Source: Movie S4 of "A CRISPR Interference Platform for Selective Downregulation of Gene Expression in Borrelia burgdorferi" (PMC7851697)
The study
The authors adapt CRISPR interference (IPTG-inducible dCas9 plus a constitutively expressed guide RNA) to the Lyme disease spirochete B. burgdorferi and test it on four motility and cell shape or division genes: flaB, ftsI, mreB and rodA.

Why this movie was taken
It belongs to a set comparing live cells of control and flaB-targeting strains, with and without IPTG. flaB encodes flagellin, the major structural component of the periplasmic flagella. If the numbering is right, this is strain CJW_Bb313 (dcas9 and the flaB guide on one shuttle vector) after 2 days in 0.1 mM IPTG. Single panel, one cell, apparently inverted darkfield (cell dark on a light background), no fluorescent marker. The printed clock, apparently in seconds, runs from 00.200 to 19.800, about 0.2 s per frame. The black bar is a scale bar; its length is not given in the material available.

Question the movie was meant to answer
What shape does the cell have, and does it move and how, under these conditions?

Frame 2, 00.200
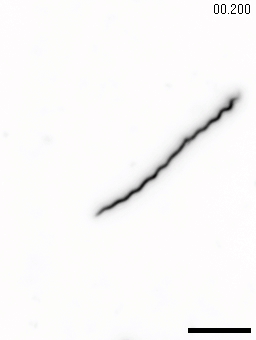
This is a single *Borrelia burgdorferi*, a spirochete whose motors lie inside the cell. In wild type, bundles of periplasmic flagella anchored near each pole wrap around the protoplasmic cylinder beneath the outer membrane and overlap toward midcell. Their stiffness bends the otherwise rod-shaped cylinder into a flat wave, and their rotation sends that wave along the body to drive swimming. FlaB thus supplies both skeleton and propeller, and flaB null mutants are known to be straight and nonmotile. If the strain assignment is right, IPTG-induced dCas9 has been blocking flaB transcription for two days. This stops new flagellin synthesis but does not remove existing filaments, which must be diluted by growth and division.

The cell, about three scale bars long, is nearly straight overall yet still carries shallow, closely spaced undulations along much of its length. They are deepest near the upper pole and flattest in a stretch near midcell. The body is therefore not a smooth rod, and residual flagella probably still deform it, perhaps less completely away from the poles. A flat wave viewed partly edge-on would also look shallow, so one frame cannot establish FlaB loss. The upper tip is blurred, from motion or defocus. Whether the waves travel will show if working motors remain.

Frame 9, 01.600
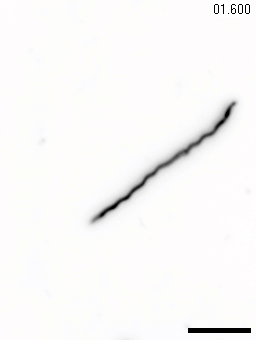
The cell rolls slowly about its long axis, by roughly 0.4 turn in 1.4 s, rather than swimming. The small kink near midcell keeps its place along the body but passes from one flank to the other, and the gentle overall bend reverses toward its mirror image. Over the same time the crests of the fine undulations, spaced about 0.28 scale bar apart, slide toward the lower pole by about 0.4 of that spacing. A shallow helix that rolls as one piece does exactly this, whereas a flat wave would only flatten and reappear in place. A propagated helical wave would move its crests alike, but need not take the kink round the body in step. The cylinder therefore looks like a helix of largely fixed shape.

Near the upper pole the deep waves become shallow, with a dense spot, as expected if bends now point along the viewing axis. The tip has sharpened, so its earlier blur was probably mostly defocus.

Both poles shift only about 0.15 scale bar, in roughly the same direction, so there is little net travel. Weak torque from remaining flagella could turn the cell, but thermal motion or flow could also roll so thin a body, so working motors are not yet shown.

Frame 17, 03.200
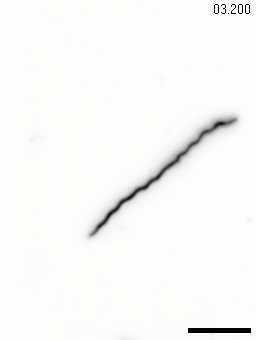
The cell keeps rolling in the same sense, by about a third of a turn over 1.6 s. The end segment at the upper pole swings gradually from one flank to the other. The midcell kink stands out most on its new flank near 2.0 s and then sinks toward the axis by 3.2 s, without going back. The end bend passes its extremes later than the kink, as it should if the two point in different directions around one rigid body, so no twisting between end and midcell is needed.

The fine crests slide another third of their spacing toward the lower pole, both below and above the kink, in step with this roll. In a viscous fluid, a rolling helix whose crests run toward one pole should push the cell toward the other. Here both poles instead shift about 0.15 scale bar toward the lower pole, slightly obliquely to the long axis. The slip is thus opposite to the thrust this roll would give, which suggests drift more than propulsion.

What turns the body is open: residual polar flagella, flow and thermal motion could each do it. Whatever torque acts is not producing effective swimming here.

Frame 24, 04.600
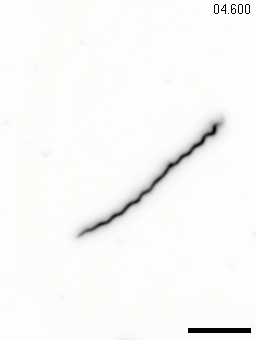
The cell rolls on in the same sense by a little more than a quarter turn, which completes about one revolution since 0.2 s and brings back nearly the same pose. Its gentle arch reverses, and the midcell kink crosses the axis and re-emerges on the flank where it began, at the same place along the body. The end near the upper pole shows this is rotation out of the image plane rather than flat bending: it foreshortens into a dense spot at 4.0–4.2 s, then opens into a sharp hook on the other side by 4.4 s, its tip still out of focus.

The lower half reverses slightly before the upper end. A lasting three-dimensional shape, with bends in different planes, would do this without twisting or flexing, though slight flexing remains possible.

The fine crests again slide toward the lower pole, by the same fraction of their spacing as the body turns. Poles and kink shift lengthwise the same way by about 0.15 scale bar. Thrust from this roll should push the cell the other way, so drift explains the slip better.

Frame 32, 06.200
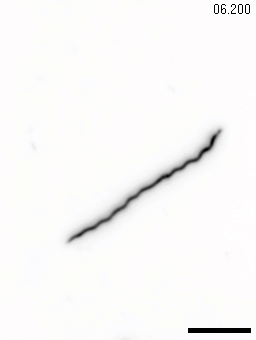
The cell holds one orientation for about a second, then rolls again in a quick step. From 4.6 to 5.6 s, the hook near the upper pole and the midcell kink keep their flanks apart from a slight wobble, and the fine undulations stay in place along the body. By 6.0 s the hook has opened into a steeper end segment with its tip in focus, the kink has sunk into a dense spot near the cell's axis, and the arch has flattened, while the fine crests jump toward the lower pole. The features change together, supporting a partial roll, a little over a fifth of a turn, of a lasting three-dimensional shape.

Thermal rolling should step either way, yet this step adds to about one and a quarter turns in one sense since 0.2 s. The pauses argue against steadily driven motors, so intermittent residual flagellar torque or uneven turning in flow fits better, though the run is still short.

The cell also slips another 0.15 scale bar or so toward the lower pole. About two thirds of this happens during the pause, without visible rolling or moving crests, so drift looks likelier than thrust.

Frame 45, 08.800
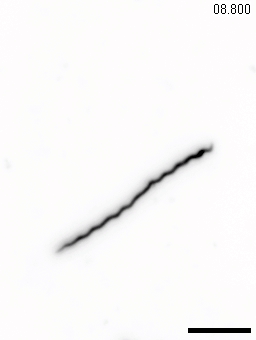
The cell rolls through about three quarters of a turn, all in one sense, as a largely fixed three-dimensional shape. The midcell kink goes from its axis to one flank, back to the axis by 8.4 s and onto the opposite flank by 8.8 s. The bend near the upper pole follows the same cycle about a quarter turn behind, ending foreshortened into a dense spot with its tip cocked up. The fine crests meanwhile travel about three quarters of their spacing toward the lower pole. That shared timing argues against much twisting between end and midcell, and against a wave driven along a non-rotating body. The last fifth of a turn takes only about 0.4 s.

The roll has now made two turns the same way, which is hard to reconcile with unbiased thermal motion. Residual flagella could supply such torque, since in spirochetes the cylinder is believed to turn opposite to its flagella (PMC7225975), but shear could too.

Poles and kink slide together lengthwise by about 0.25 scale bar, again toward the lower pole and mostly before the fast step. The moving crests should push the cell toward the other pole, so this slip fits steady drift rather than feeble thrust.

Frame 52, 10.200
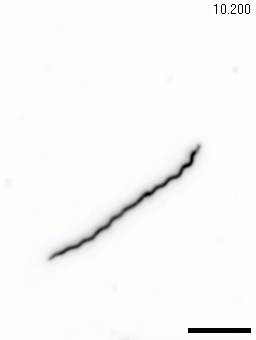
The cell rolls about another fifth of a turn in the same sense, which nearly completes one revolution since 6.2 s. The kink leaves its flank and sinks again into a dense spot near the axis. The bend near the upper pole, foreshortened at 8.8 s, opens onto the flank the kink has just left. The body thus regains nearly its 6.2 s pose, strong support for a lasting three-dimensional shape. With about two and a quarter turns now made one way since 0.2 s, a biased torque is favoured over purely thermal rolling, though whether flagella or flow supply it is not shown. The turn took about 4 s, with a near-pause until 9.4 s that included a slight backward rock, so the torque is weak or uneven.

Poles and kink slip together another 0.17 scale bar toward the lower pole, now mostly during the roll. The fine crests move the same way along the body, so the roll's own thrust should oppose this slip. Faint suspended particles also move, some of them roughly in the cell's direction, so flow explains the slip better.

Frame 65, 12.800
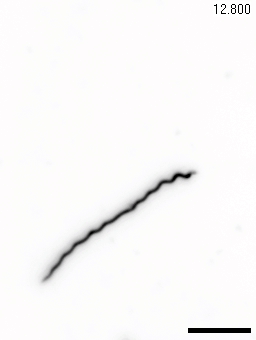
The cell keeps rolling in the same sense, by a little over 0.4 turn, bringing the run to about 1.4 turns since 6.2 s, and then comes to rest from about 12.4 s. The midcell kink again leads, moving from the axis to the flank opposite the one it occupied at 8.8 s. The bend near the upper pole follows: it foreshortens into a dense streak by 11.6 s, then opens as a hook on the kink's new flank by 12.4 s. The lower end reverses slightly earlier. This repeated order strengthens the case for a lasting three-dimensional shape turned by weak, one-way torque, perhaps from residual periplasmic flagella, although steady shear could also turn it.

The kink and the neighbouring flat stretch keep their places along the body, while the fine crests slide toward the lower pole by the same fraction of their spacing as the body turns. They are the turns of a rolling helix, not a wave driven through the cell. The cell slips about 0.3 scale bar toward the lower pole at nearly the pace seen during earlier pauses. Slip that ignores roll rate and runs with the crests fits drift better than thrust, and nearby particles also move partly that way.

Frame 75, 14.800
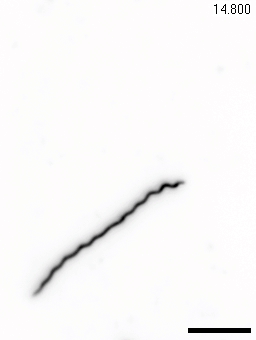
The cell almost stops rolling for about 1.6 s. The midcell kink, the hook near the upper pole and the fine undulations keep their flanks and places along the body. Only by 14.8 s does the kink begin to thicken into a dense spot while the upper tip sharpens, probably the start of another partial roll. Wild-type *Borrelia* pausing between runs is known to flex as its two flagellar bundles work against each other, but this body barely changes shape, so little motor force seems to act on it.

The pause weakens my recent case for steady one-way torque. Intermittent residual torque, uneven turning in shear, or a bent body resting briefly in a favoured orientation all remain possible.

Meanwhile the cell slips about 0.25 scale bar lengthwise toward the lower pole, at nearly its earlier rolling pace. Axial slip without rolling or a travelling wave is best read as drift. One faint particle appears to move roughly parallel to the cell and farther, though another moves differently.

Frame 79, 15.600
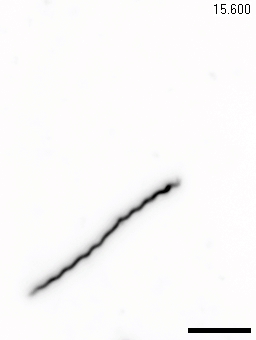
The cell resumes rolling as a body of largely fixed shape, by nearly a third of a turn in 0.8 s, its quickest turning so far. The midcell kink moves from its axial dense spot onto one flank while keeping its place along the body. The lower half loses its arch first, mostly by 15.2 s, and the hook near the upper pole then foreshortens into a dense knot with a blurred, upturned tip. This closely matches the 8.8 s pose, so the cell has made one more same-sense turn in just under 7 s. That partly restores the case for weak one-way torque from residual periplasmic flagella, which the last pause had weakened, but uneven turning of a bent body in shear would look alike.

The fast roll gives no gain in progress. The fine crests run nearly a third of their spacing toward the lower pole, yet the body slips only about 0.03 scale bar that way lengthwise and 0.06 sideways, a lengthwise pace about a third of that during the pause. Crests moving this way should push the cell backward, so the slowing could be a trace of opposing thrust, or chance variation in drift. Drift remains the better explanation of the slip itself.

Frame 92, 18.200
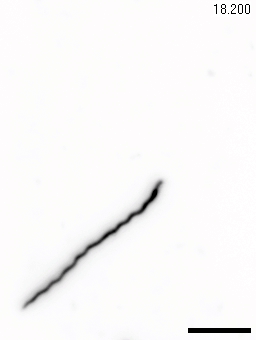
The cell keeps turning as a largely fixed three-dimensional shape, but unevenly, by a little over a quarter turn. From 16.0 to 16.8 s the midcell kink and the hook near the upper pole hold their flanks and the fine crests stand still. By 17.4–17.6 s the kink sinks toward the axis and the end segment steepens with its tip in focus, recovering the pose seen near 6.2 and 10.2 s. By 18.2 s that end foreshortens, the lower arch has gone and turning has stopped again. This order repeats the earlier turns, supporting same-sense rotation. In a single frame at 15.8 s the stretch between kink and upper end shows a doubled outline, probably a quick sideways jerk during one exposure; it leaves no change by 16.0 s.

Several slow phases have come with the kink on a flank. The stationary crests show that the roll itself pauses, so this is not just projection. A bent body may linger there in shear or near a surface, and intermittent torque from residual periplasmic flagella also remains plausible.

The cell slips another 0.2 scale bar or so toward the lower pole, with the crests rather than against them. One particle shows almost no net movement while another travels farther than the cell, so uniform flow is not secure, but thrust from this roll would act the other way.

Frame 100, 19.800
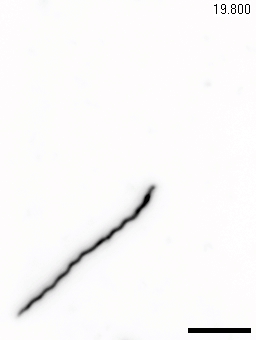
The cell rocks slightly out and back, by less than a tenth of a turn, instead of completing another turn. The upper end foreshortens further by 18.8 s, opens into a hook with a sharp tip by 19.2 s, then closes to a dense spot, nearly regaining the 18.2 s pose by 19.8 s. The midcell kink stays near the axis, where a half turn should have mirrored the body. The lower end bends and straightens too. Thermal rocking, or a brief motor reversal, could do this. It barely dents the record of about 3.3 turns in one sense since 0.2 s, which is too one-sided for unbiased thermal rolling and points to an uneven one-way torque, from residual flagella or from flow.

Cell and one nearby particle both shift by about 0.15 to 0.2 scale bar, the particle more steeply, so drift still suffices. The slip continues although the roll has stopped. Over the movie, the slips total less than about one body length.

The cell thus keeps a shallow helical, bent body but shows no effective swimming. If the strain assignment holds, this fits flagellin depletion that leaves too little filament to propel the cell; whether remaining filament still shapes the cylinder is a guess. FlaB measurement and control cells would be needed to establish that.

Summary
In wild-type *Borrelia burgdorferi*, FlaB-built periplasmic flagella bend the cell cylinder into a flat wave and their rotation propagates that wave backward along the body (PMC5595309). This cell instead has a shallow helical shaft, with crests about 0.28 scale bar apart, and a more deeply and more flatly waved upper end. It rolls as one rigid body, about 3.3 turns in the same sense in 19.6 s. The crests slide toward the lower pole by one spacing per turn, and the kink and both end bends reverse in step. Rolling is uneven: one turn by 4.6 s, a second by 8.8 s, a halt from about 12.4 to 14.6 s, a third turn by about 15.6 s, then only slight rocking after 17.8 s. Such one-sided turning is not expected from unbiased thermal motion.

The cell also translates about two scale bars, or two-thirds of its length, toward its lower pole. It averages roughly 0.10 scale bar per second, with no relation to roll rate. Crests running toward the lower pole should push the cell the other way, so the slip is not thrust from this roll. Faint particles drift on average partly the same way, which supports flow, though few could be followed. The source of the rolling torque, residual flagella or shear, is not shown, and flagellin was not measured.

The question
The movie answers this for one cell. Shape is clear: long, thin and nearly straight overall, yet finely helical, with a persistent kink and a bent upper end (0.2, 4.6 and 10.2 s). It is not the smooth rod expected of a *flaB* null. Movement is also clear: rigid, irregular one-way rolling with slow drift, and no swimming (14.8 and 19.8 s). Two other movies of this set show cells only 1.3 to 1.5 scale bars long, with waves more widely spaced and generally deeper. Their undulations often change markedly within 0.2 s, so the imaging can reveal active bending that is absent here. The strain and the conditions of those cells are inferred from file order, so they do not prove that CRISPRi caused the difference.

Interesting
The cell is about twice as long as those cells. Flagellin depletion may hinder division; loss of another flagellar regulator, FlhG, also gives elongated rods about twice wild-type length (PMC13712777). This is a guess from few cells. Measuring length over days of induction, with septum labelling, would test it.

The shaft is helical, but the upper end waves mostly in one plane. Paralysed *motB* mutants keep a flat wave only near the ends, where flagellar ribbons remain (PMC5595309), so this pole may hold leftover flagella, perhaps unequally inherited. A still longer cell in another movie of the set has the same 0.28-bar spacing on its shaft and deeper waves at one end. My confidence is moderate for the shapes and low for the cause. Tomography of both poles and pulse-labelled FlaB would help. The fine helix could instead belong to the cylinder's own wall.

The kink lies about two-fifths of the way from the upper pole, beside a flatter stretch, and stays there while turning with the body. It could mark a developing division site or a gap in flagellar coverage. Its persistence is clear, but its cause is a guess. Membrane and peptidoglycan labelling would test this.

